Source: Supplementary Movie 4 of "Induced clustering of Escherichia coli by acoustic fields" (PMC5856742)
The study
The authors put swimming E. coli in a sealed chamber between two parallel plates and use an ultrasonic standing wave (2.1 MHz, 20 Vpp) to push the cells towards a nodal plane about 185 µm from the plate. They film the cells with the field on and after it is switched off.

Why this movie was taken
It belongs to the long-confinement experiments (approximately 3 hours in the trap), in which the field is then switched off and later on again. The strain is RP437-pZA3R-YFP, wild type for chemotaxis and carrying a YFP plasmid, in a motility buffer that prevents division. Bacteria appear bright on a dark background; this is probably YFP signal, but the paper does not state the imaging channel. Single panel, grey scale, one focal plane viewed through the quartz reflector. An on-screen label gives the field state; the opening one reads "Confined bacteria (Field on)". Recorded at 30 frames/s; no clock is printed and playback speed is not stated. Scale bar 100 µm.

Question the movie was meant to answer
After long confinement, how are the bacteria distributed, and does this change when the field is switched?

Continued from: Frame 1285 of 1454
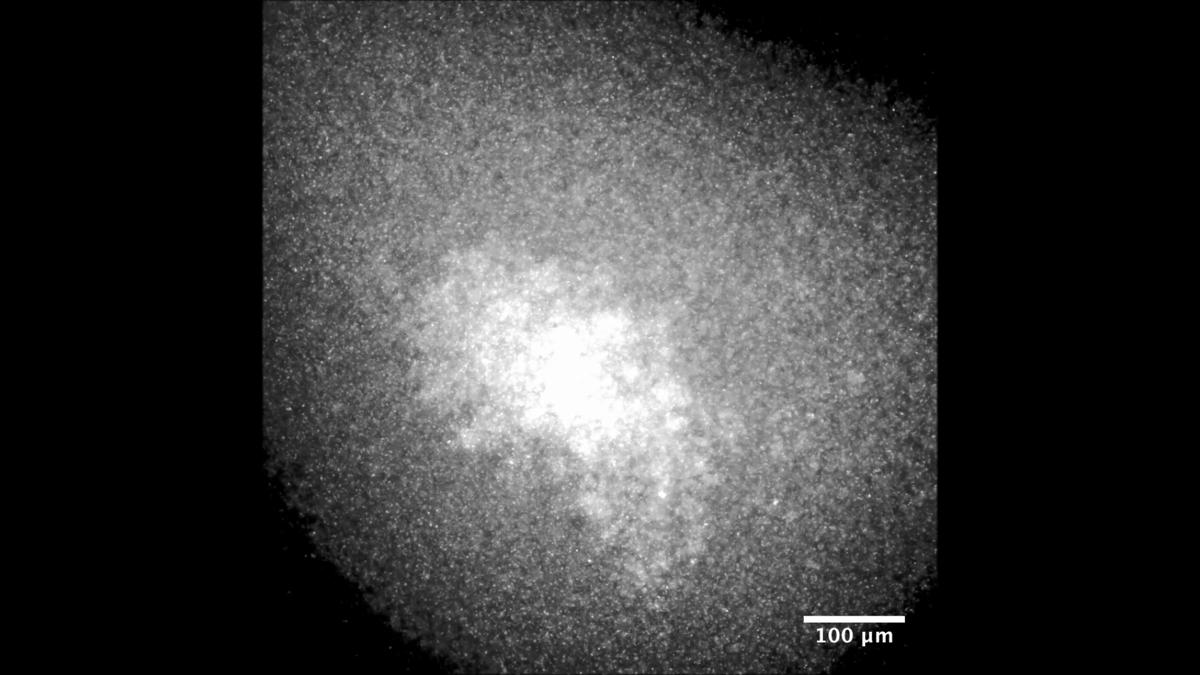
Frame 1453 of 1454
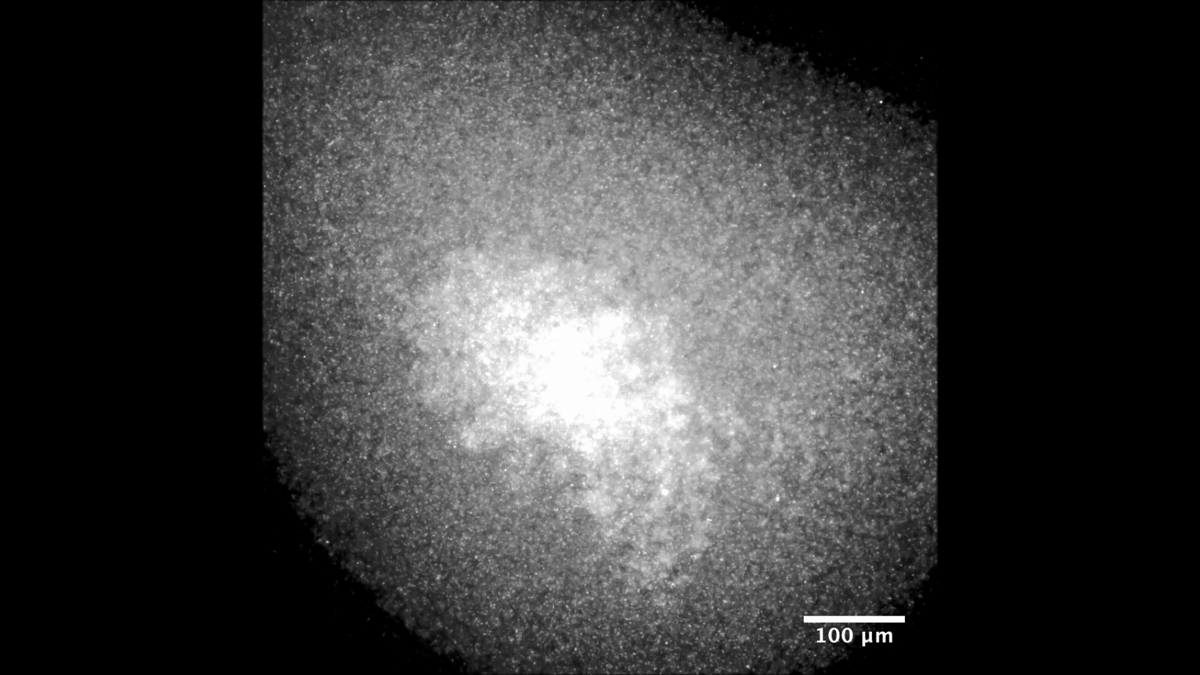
The trapped layer has essentially reached its steady arrangement: bulk inflow has almost stopped, leaving mainly local jostling. No field label is shown, but cells stay resolved across the lawn, so the field is probably still on. Over about 5.6 s, if real time, the tail clump and the bright speck beside it each shift only about 3–5 µm, while the layer's edge gains or loses roughly 10–15 µm at most.

One small patch in the lawn, about 15 µm wide, fades gradually in place. Free swimmers should scatter it within about a second, whereas the surrounding cells wander only 1–2 µm in 0.6 s, which would blur its edges over these seconds. Its slow fading therefore fits crowded cells that are hardly swimming, as before release.

The aggregate keeps its lobes. Across the movie, release and reactivation displace this uneven population without erasing it: acoustic force mainly sets where the layer sits, while the near absence of swimming, with or without cohesion, probably preserves its dense core. Adhesion and other causes of clumping remain unseparated, and the field-off period's length is unknown.

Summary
*E. coli* held for about 3 hours by acoustic radiation force form a crowded layer, with a dense aggregate inside a looser lawn. Times assume real-time playback. With the field on (0–10 s), the aggregate kept its lobes, and cells around it only jostled, by about 1–2 µm in 0.6 s, so most had probably stopped swimming. With the field off (label from 11.5 to about 28 s), cells did not scatter independently. The layer left focus from its dense middle and its rim drew inward by 20–30 µm; then the blurred rim spread outward while gaps opened in the lawn, probably because the cell-rich layer sank as a plume. Cells left in the focal plane drifted inward at 2–5 µm/s with hardly any runs. A probable cut at 29.4–29.5 s hides how long release lasted. With the field back on, cells returned to focus and spread outward far faster than swimming, mostly by 30.8 s. Over the next 18 s the aggregate was carried about 75–80 µm back as a group, the layer contracted, and the lawn became even. By 48.4 s it had nearly stopped moving.

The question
The movie answers this partly. After long confinement the bacteria are unevenly distributed: a lobed, dense aggregate within a thinner lawn (frames 1–298). Switching off clearly changes the layer's depth and form, but the aggregate does not visibly disperse (frames 466–883). Switching on restores a focused layer (frames 886–925), and the aggregate ends about 20–25 µm from its first position with similar lobes and tail (frames 1 and 1453). The field therefore holds the layer in its plane and probably gathers it laterally. The pattern probably survives because the cells hardly swim, with cohesion possible. In two other movies of the study, swimming layers behave differently: one spreads outward within the plane, and one sinks as plumes but becomes nearly uniform within about 10 s. The hidden off-period, saturated core and single focal plane leave long-term dispersal and adhesion unresolved.

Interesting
First, motility seems largely lost. Specks keep 60–75% of their fine pattern after 0.6 s, where swimmers in the study's other movies keep under 5%. I am confident of the difference, but not of its cause. Oxygen or energy shortage in the sealed, crowded layer is a guess; in crowded droplets *E. coli* become immotile where oxygen runs out (PMC12541401). An oxygen sensor, fresh buffer after release, and a time series of confinement would test it.

Second, the aggregate's lobes, tail and a bright speck near the tail recur after release and recapture. Cells may stick together, or viscous flow may simply carry neighbours back when nothing stirs them. Strains lacking surface adhesins, or lacking flagella, and longer release would help separate these.

Third, the released layer moves as a body, with inflow in the focal plane, apparent outflow of the blurred rim, and lanes that resemble sinking plumes. Collective settling is likely, but depth is not seen. Side-view imaging and a density-matched buffer would test it.

